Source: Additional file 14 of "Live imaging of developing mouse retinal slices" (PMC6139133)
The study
The authors set up a method for culturing 200 µm vibratome slices of early postnatal mouse retina in agarose on glass-bottom dishes. They film them in cross-section on an inverted confocal microscope at 37 °C and 5% CO2, and test which events in developing retinal cells can be followed.

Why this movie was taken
It is an example of imaging inside cells. The slice is from a P0 mouse carrying the Mito-Dendra reporter, which labels mitochondria with a fluorescent protein; no other treatment is described. It is a high magnification view of a retina that had already been filmed for 530 min. Three panels show the same field: left, a grey image that appears to be transmitted light; middle, the reporter, shown in red; right, the two overlaid. The clock runs from 0 to 390 min over 40 frames, about 10 min apart. Scale bar 20 µm. Z-stack settings are given only for the earlier movie. The orientation of the retina and its layers are not labelled.

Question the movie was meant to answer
What do mitochondria do over several hours in cells of a cultured retinal slice, and how well can they be resolved across the tissue?

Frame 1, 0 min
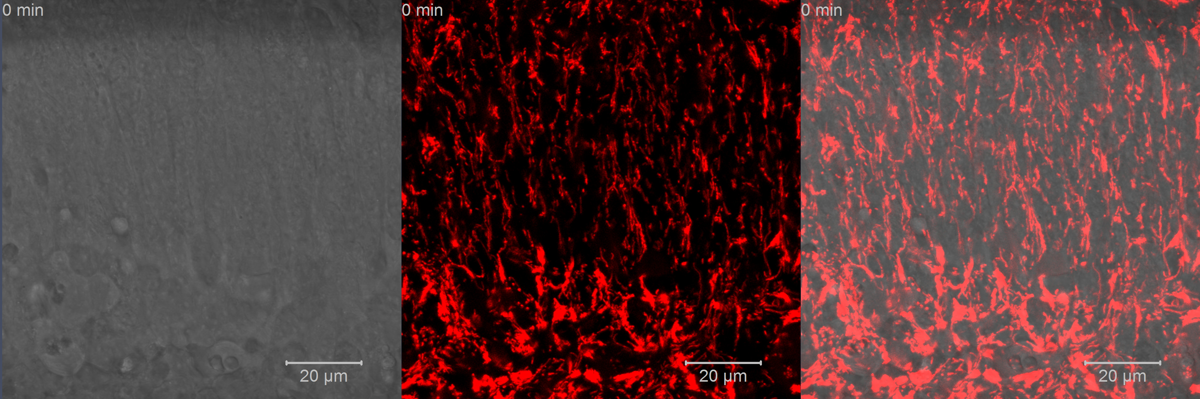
This is a newborn mouse retina in cross-section, a tissue still building itself. At P0, retinal progenitors and young neurons pack into a neuroblastic layer as thin, radially stretched cells, and progenitor nuclei shuttle along that axis to divide at the apical surface. Retinal ganglion cells, born earlier, already sit on the inner side with amacrine cells. Mitochondria supply ATP and buffer calcium, and they travel on microtubules, fuse and divide, so Mito-Dendra reports both their arrangement and, indirectly, cell shape and health. The movie asks how far that can be followed over 390 min, in tissue already filmed for 530 min.

At the start, two territories differ. Across most of the field, slender cells hold threadlike mitochondria aligned with their long axis, squeezed into narrow cytoplasm beside dark, presumably nuclear gaps. Below, larger cells carry dense mitochondrial masses around dark somata, some with branches running sideways. This is probably the inner retina and ganglion cell layer, which would place the apical side at the top. Saturated signal there hides individual organelles. The many intact threads argue against widespread fragmentation, but rounded, vesicle-like bodies in transmitted light at the inner left may be swollen or dying cells, perhaps ganglion cells whose axons were cut in slicing.

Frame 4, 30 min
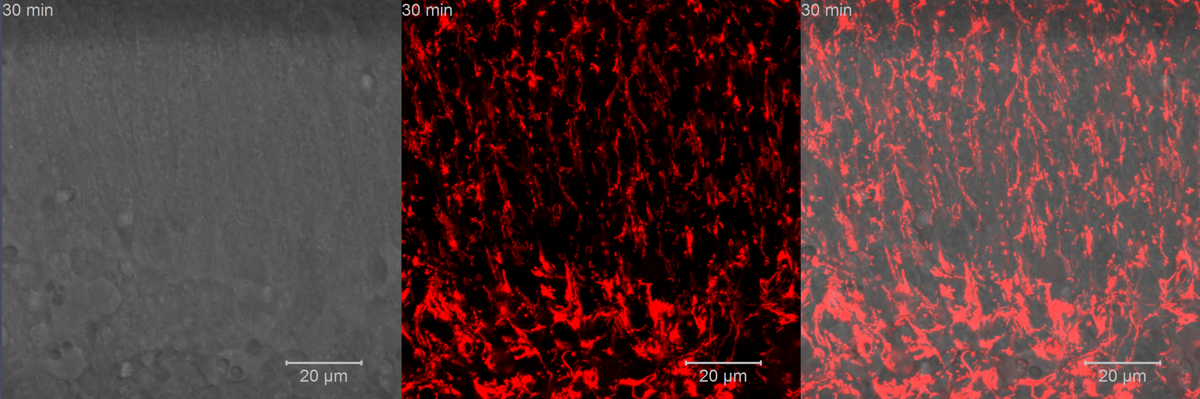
The retinal cells hold their overall architecture while rearranging mitochondria within it. In the neuroblastic layer, threads stay radial but their individual paths differ at nearly every 10 min step, probably through transport, fusion, fission and movement of the cells themselves. Mitochondria elsewhere can cross many micrometres in 10 min, so individual organelles cannot be tracked reliably here, and small focus shifts would add to the turnover. The inner cells are steadier: their dense masses persist around dark somata, and a tapered, mitochondria-filled process keeps pointing outward into the neuroblastic layer, while neighbouring masses change shape.

One inner cell supports the suspicion of injury. A swollen, rounded body about 10 µm across coincides with hazy reporter signal, and separate round mitochondria line its edge at all four times, unlike the threads nearby. Swelling with fragmentation would fit calcium overload or energy failure, but this appears local, since threads remain elsewhere. Small rounded bodies already move through the neuroblastic layer: a bright one shifts about 4 µm outward and a dark one beside it about 8 µm inward by 30 min. Another bright body appears in the outer retina at 20 min. These could be dying cells, their debris, or compact living cells.

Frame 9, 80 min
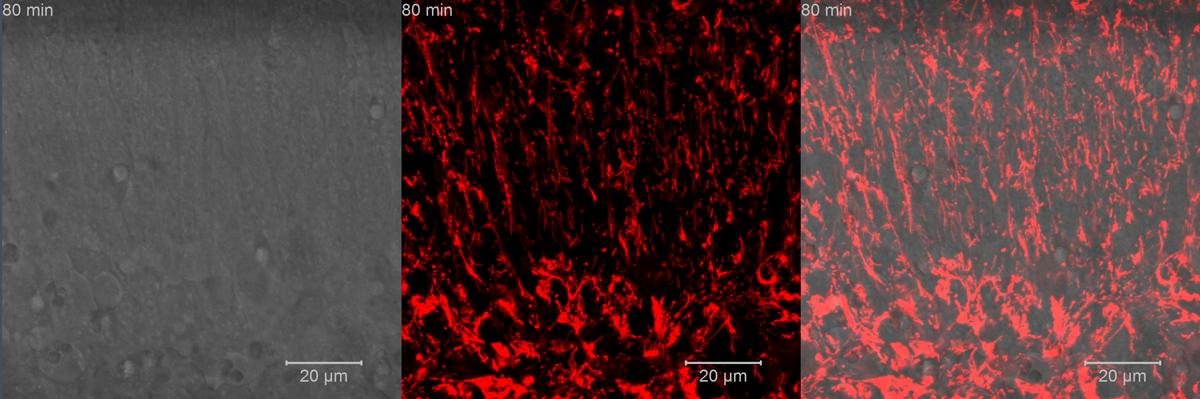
Small rounded bodies travel through the tissue while the radial scaffold of the retina holds. Two move outward from the inner retina by roughly 10 µm, slowly at first and then in fairly even steps of about 3 µm per 10 min. A third, the bright one already moving outward, advances another 5–6 µm. The body in the outer retina moves inward by about 8 µm, mostly by 60 min. Opposite directions rule out simple slice drift. They carry no obvious dense mitochondria and, at about 4 µm, are small for whole cells, so they are probably dying-cell remnants, perhaps carried by microglia or shifted by neighbouring cells. Compact migrating cells remain possible, since neither membranes nor microglia are labelled.

The inner cells rearrange their mitochondria around somata that stay largely in place. Some dense masses open into thinner, branched networks around dark somata by 70–80 min, while one mass narrows into an outward-pointing spire by 70 min; transport, cell-shape change or a slight focus shift could contribute. Neuroblastic cells keep long radial threads, so the suspected injury has not become general mitochondrial fragmentation.

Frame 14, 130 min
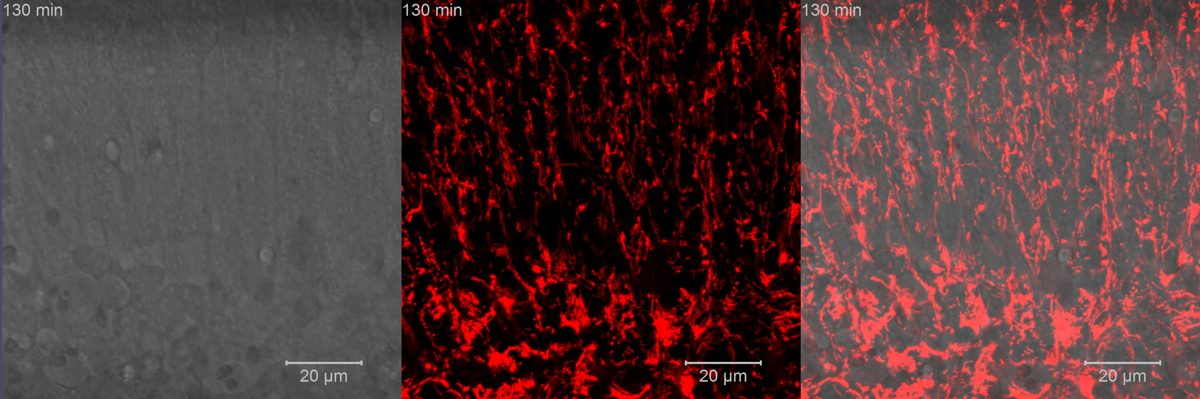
The inner retinal cells keep their mitochondria anchored near the soma while remodelling the branches. One cell shows it best: its dense mass is present throughout, opens into several arms around 110 min and is compact again by 130 min. The core probably sits near the nucleus, with microtubule transport, fusion and fission reshaping the arms. Just outward, fine mitochondria-bearing processes run sideways, clearest at 90–100 min, perhaps amacrine or ganglion cell neurites in the forming inner plexiform layer. A radial column here becomes longer and more continuous by 130 min, through mitochondrial redistribution or a process entering focus.

The rounded bodies diverge. One moves outward another 6 µm or so, with a tapered tail about 10 µm long trailing behind it toward the inner retina, and is itself radially elongated by 130 min. It may be the head of a compact migrating cell, or a remnant lodged inside a radial cell's process. The small bright body continues outward by about 9 µm without reversing. A second outward mover nearly stalls. The outer one swings inward by 100 min and largely returns by 130 min, so its earlier inward movement was not sustained. Threads elsewhere remain, arguing against spreading injury.

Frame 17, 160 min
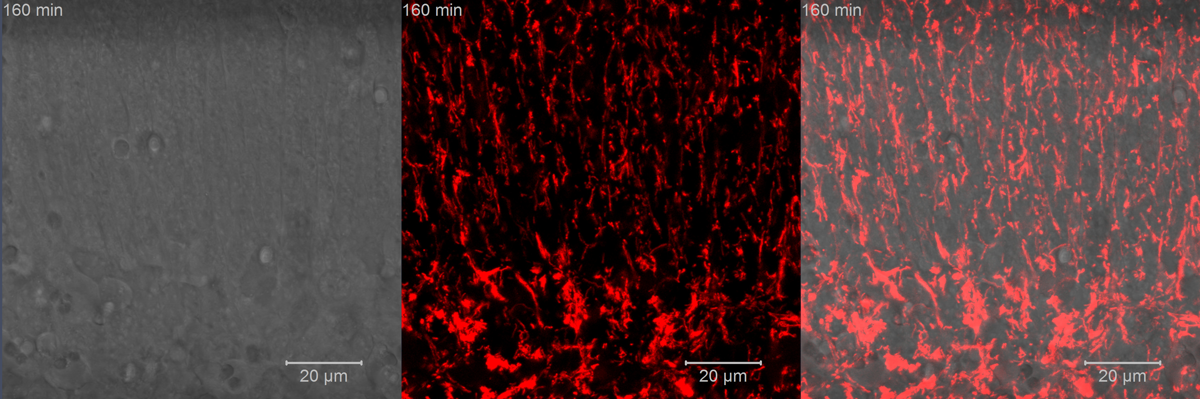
One cell at the inner edge of the neuroblastic layer gathers its mitochondria into a branched array. A hazy mass there at 140 min is replaced at 150 min by a thick wedge continuous with a radial column. By 160 min it has three arms, one outward, one sideways and one inward. Mitochondria probably collect where processes meet the cell body, as expected in a young neuron extending neurites, but the earlier haze means that part of this could be the cell coming into focus. A neighbouring radial strand, present throughout, thickens into one nearly continuous bundle, and the adjacent dense mass stretches radially. The fine sideways processes in another part of the inner retina break into shorter pieces, perhaps by leaving the focal plane.

The rounded body that had lengthened radially shifts sideways by about 3 µm, stops advancing and is round by 150 min. That weakens the migrating-cell reading, although a paused cell could also round up. Neuroblastic threads remain radial, so there is still no general fragmentation.

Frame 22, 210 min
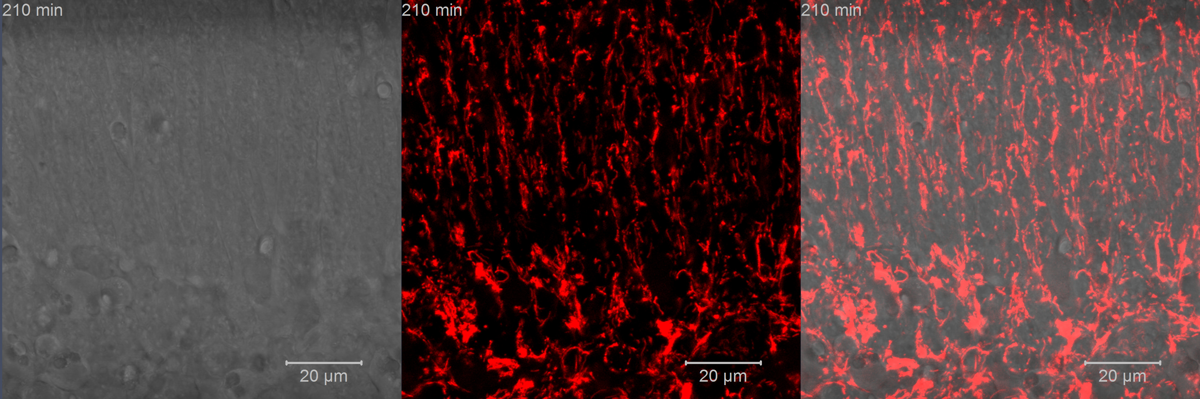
The branched cell at the inner edge of the neuroblastic layer does not keep its three mitochondrial arms. At 170 min all three are still present and the inward one has lengthened to about 14 µm; by 180–190 min the sideways arm is gone and mitochondria lie mainly in a thick outward process. At 200 min this column splits into a distal clump and one near the soma, and by 210 min a looped thread lies next to the latter. Transport and network remodelling probably drive this, with a focus or cell-shape change possible. It weakens my neurite-extension reading: the arms show where mitochondria are, not that processes grew. The neighbouring bundle also thins and breaks up after 170 min.

A dense inner mass instead joins a radial strand about 20 µm long at 190 min, which later becomes discontinuous.

Across the inner retina, Mito-Dendra signal falls by about 14% in this interval while the outer neuroblastic layer holds steady. Uniform bleaching would not spare one layer, so inner cells may be losing mitochondria or leaving the plane.

The body that had lengthened and rounded up drifts outward by about 5 µm, as does the small bright one. A larger body beside the first moves about 10 µm by 200 min, then partly returns. Neuroblastic threads persist.

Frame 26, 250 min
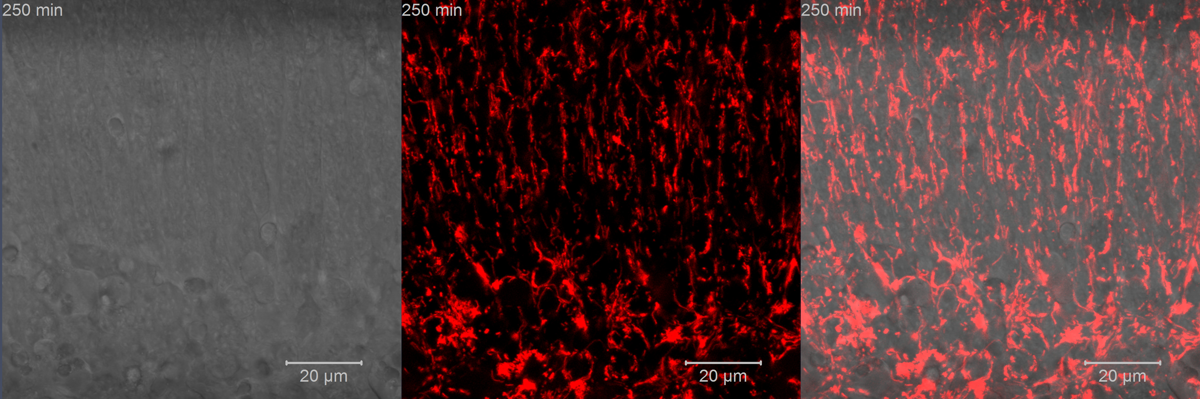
One retinal cell at the inner edge of the neuroblastic layer loosens the mitochondrial basket around its soma. At 210 min mitochondria nearly enclose a dark, radially elongated space of about 7 × 15 µm, presumably its nucleus. The basket becomes a cup open toward the outer retina by 230 min, then narrows inward, and by 250 min only separated radial strands remain. Mitochondrial redistribution or nuclear displacement could do this, but so could a tilted soma leaving the focal plane; it doesn't prove nuclear migration.

A nearby inner cell keeps its dense core in place, again suggesting perinuclear anchoring. Its neighbour shows beaded mitochondria at 240 min but radiating threads at 250 min, so the beading is not evidence of lasting fragmentation. Another inner cell opens a fine branched array by 250 min.

The larger outer rounded body moves inward about 6 µm while its companion barely shifts, so they are not a linked pair. Neuroblastic mitochondria stay radially aligned.

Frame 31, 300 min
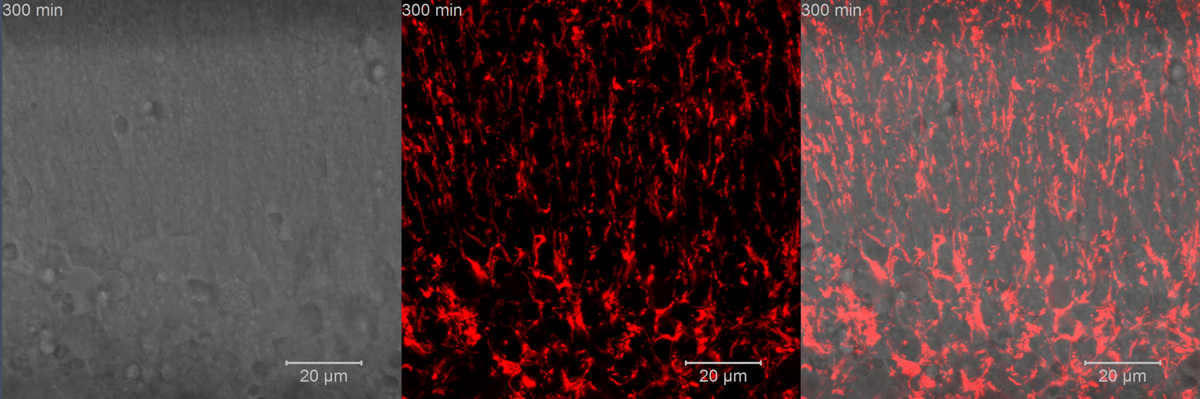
The inner retinal cells keep reshaping their mitochondria, but their dense cores and thicker processes outlast the finer branches. In one cell at the inner edge of the neuroblastic layer, an open branched array is largely replaced by a compact wedge by 260 min. Dense signal persists there until 290 min, and at 300 min a hooked column occupies the site. Retraction and network remodelling could do this, as could a small tilt through the focal plane. The neighbouring tapered process keeps its thick mitochondrial bundle while a clump at its outer end disperses; a fork at 280 min is gone by 290 min. The radiating threads seen at 250 min are also lost within 10 min.

The larger outer rounded body reverses again, moving about 10 µm outward while its companion stays put. A small dark body instead keeps one heading, travelling about 10 µm outward, and the inner body that had stalled earlier advances again. Another rounded body becomes evident farther out from 270 min. So some bodies oscillate and others travel persistently along the radial axis. Neighbours jostling them could explain the reversals; the persistent movers fit active transport by a phagocyte or within a radial process, or migration of a compact cell, better than random displacement. Neuroblastic threads remain radial.

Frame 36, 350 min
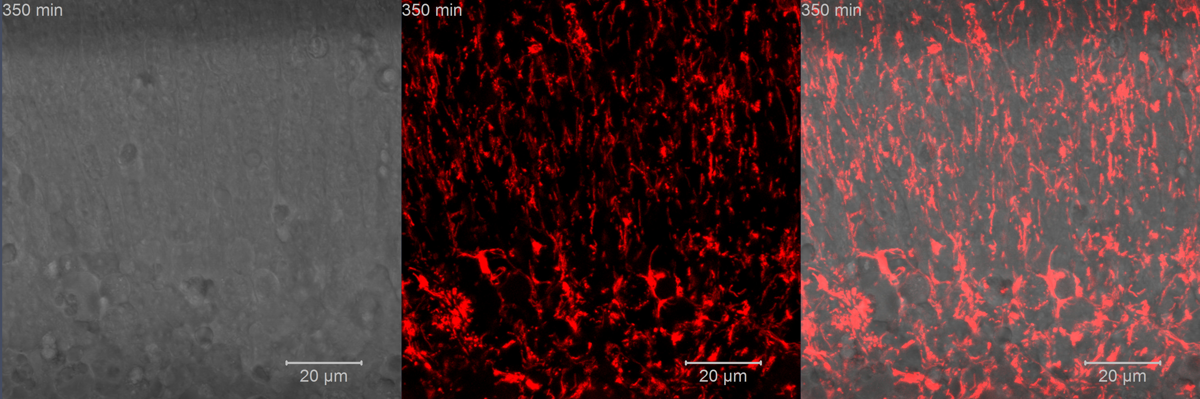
An inner retinal cell gathers its mitochondria around its soma. At 300 min they lie mainly in clumps at the outer and inner ends of a dark, presumably nuclear space. More appear along its side from 320 min, and by 350 min they nearly encircle a space about 6 µm wide, with a thin outward arm and an inward stalk. In transmitted light a rounded soma-sized outline stays at this site throughout, so large displacement of the cell is unlikely. Perinuclear clustering along microtubules therefore fits well, although a small tilt could still change which mitochondria lie in the confocal plane.

The nearby tapered bundle shortens into a clump with sideways arms, so thick mitochondrial processes are less durable than I suggested.

In the neuroblastic layer, patches of short, tangled mitochondria appear at 330–340 min and the inner one largely disperses by 350 min. Local fission or cell rounding is possible, but no division is visible, and radial threads persist elsewhere.

The larger outer rounded body moves farther outward while its companion moves about 7 µm inward, confirming independent motion.

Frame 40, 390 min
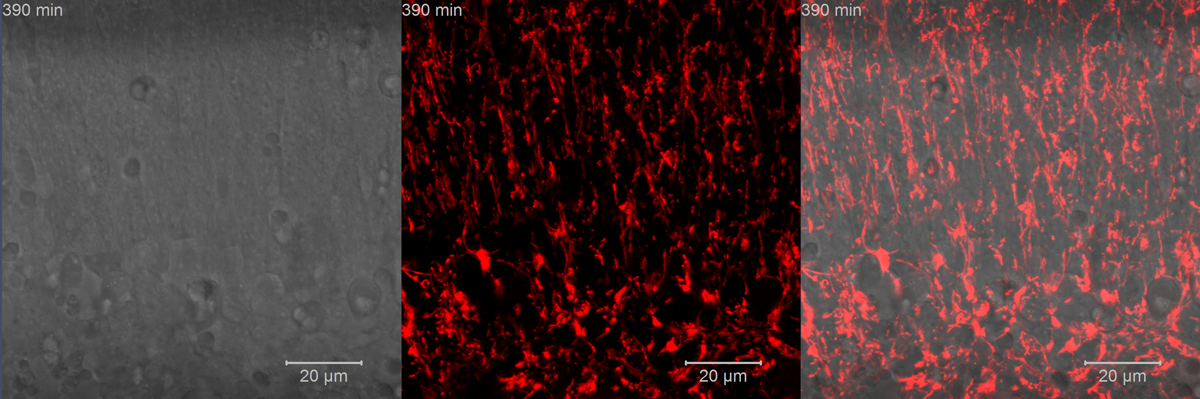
An inner retinal cell loses the mitochondrial ring around its soma within 10 min. By 360 min mainly a clump and its curved outward arm are clear; by 390 min the clump has faded to haze, while a thin outward arm is still visible. The rounded soma outline stays in place in transmitted light, so the cell itself has not left: its mitochondria have been redistributed or lost, or the soma has tilted slightly. The nearby clump with sideways arms rounds up by 390 min, with thin threads still extending sideways.

At the inner neuroblastic edge, a mitochondrial clump lengthens into a radial column of about 20 µm by 370 min, then separates into parallel threads. Probably mitochondria redistribute along a radial process, although the cell may also be moving into focus.

Injury becomes more evident in the inner retina. A round body 9–10 µm across, poor in mitochondria and holding a bright inclusion, becomes sharp by 380–390 min, and another with bright inclusions lies nearby. They may be swollen, dying cells, or may have shifted into focus. Inner reporter signal falls about 12% in this interval, somewhat more than in the neuroblastic layer.

Neuroblastic threads keep similar lengths and radial alignment, arguing against general fragmentation there. Mitochondrial arrangements are resolved for hours, but 10 min sampling cannot separate transport, fission and fusion; crowded inner masses remain harder to resolve.

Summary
Newborn retinal cells distribute mitochondria along their shape, probably by microtubule transport, fusion and fission. Throughout 0–390 min, slender cells of the presumed neuroblastic layer keep mainly radial threads among shorter pieces, with similar lengths and alignment at start and end, although individual threads change at almost every 10 min step. In the presumed inner retina, larger cells hold dense mitochondrial masses around dark somata and remodel them repeatedly. Masses open into branched networks by 80 min, one cell forms three arms at 160–170 min and loses the sideways one by 180 min, and a basket around one soma opens between 210 and 250 min. Another nearly closes at 350 min and is gone by 360 min although the soma outline stays. Dense cores usually outlast fine branches, but even thick bundles prove temporary. The layers also diverge: inner Mito-Dendra signal falls by about 36% from 0 to 390 min, while the outer neuroblastic layer loses about 5%. Rounded bodies, probably dying-cell remnants, move independently; some reverse, others travel steadily outward. By 390 min they are more evident in the neuroblastic layer, and swollen bodies are conspicuous in the inner retina: persistent threads exclude general neuroblastic fragmentation, not scattered cell death or decline of inner cells.

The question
The movie answers this partly. Mitochondria keep a stable tissue-level pattern for 6.5 h, radial in slender cells and clustered around inner somata, while their local arrangement changes within 10 min and the inner clusters dim. Frames at 0, 80, 210, 300 and 390 min show the lasting pattern; 150–210 min and 350–360 min show rapid remodelling. Resolution is good enough to distinguish threads, short pieces and branched arrays in the neuroblastic layer, but crowded, partly saturated inner masses hide single organelles, especially at 0 min. Individual mitochondria cannot be followed. Without membrane or nuclear labels and closer sampling, transport, fusion, fission, cell movement and focus shift remain inseparable.

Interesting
1. Some rounded bodies reverse, but one bright body moves about 30 µm outward between 0 and 220 min and a dark one about 20 µm between 160 and 310 min. I am confident of the motion, less so of their identity, since the paths are joined across 10 min steps. In larval zebrafish retina, radial Müller glia engulf dying cells, sometimes degrade them in the apical process, and often hand them to microglia (PMC10820749). Radial progenitors might do the same here, or microglia might carry remnants; the tapered tail behind one body fits a radial process or a migrating cell. Film membrane and microglial reporters with an annexin V probe, then deplete microglia.

2. Mitochondrial baskets around somata open or vanish in 10–40 min. In one, the soma outline stays while the ring disappears, which favours mitochondrial redistribution or loss over cell displacement; a slight tilt remains possible. Confidence is low to moderate. Add nuclear and membrane labels, take z-stacks every minute, photoconvert one cell's Mito-Dendra and disrupt microtubules.

3. The inner retina loses reporter signal while the outer neuroblastic layer nearly keeps it, and large mitochondria-poor bodies become prominent there. Uniform bleaching does not explain the difference; death of inner neurons, mitochondrial loss, or inner tissue shifting out of focus could. Axotomised ganglion cells are candidates, but about half of ganglion cells are estimated to die naturally, in a culling during the first postnatal week (PMC9071266). The preceding 530 min film shows no comparable inner loss, so extra light exposure at high magnification is another possibility. Confidence is moderate for the loss, low for its cause. Combine a ganglion cell reporter with membrane-potential and death dyes, and compare unimaged slices.

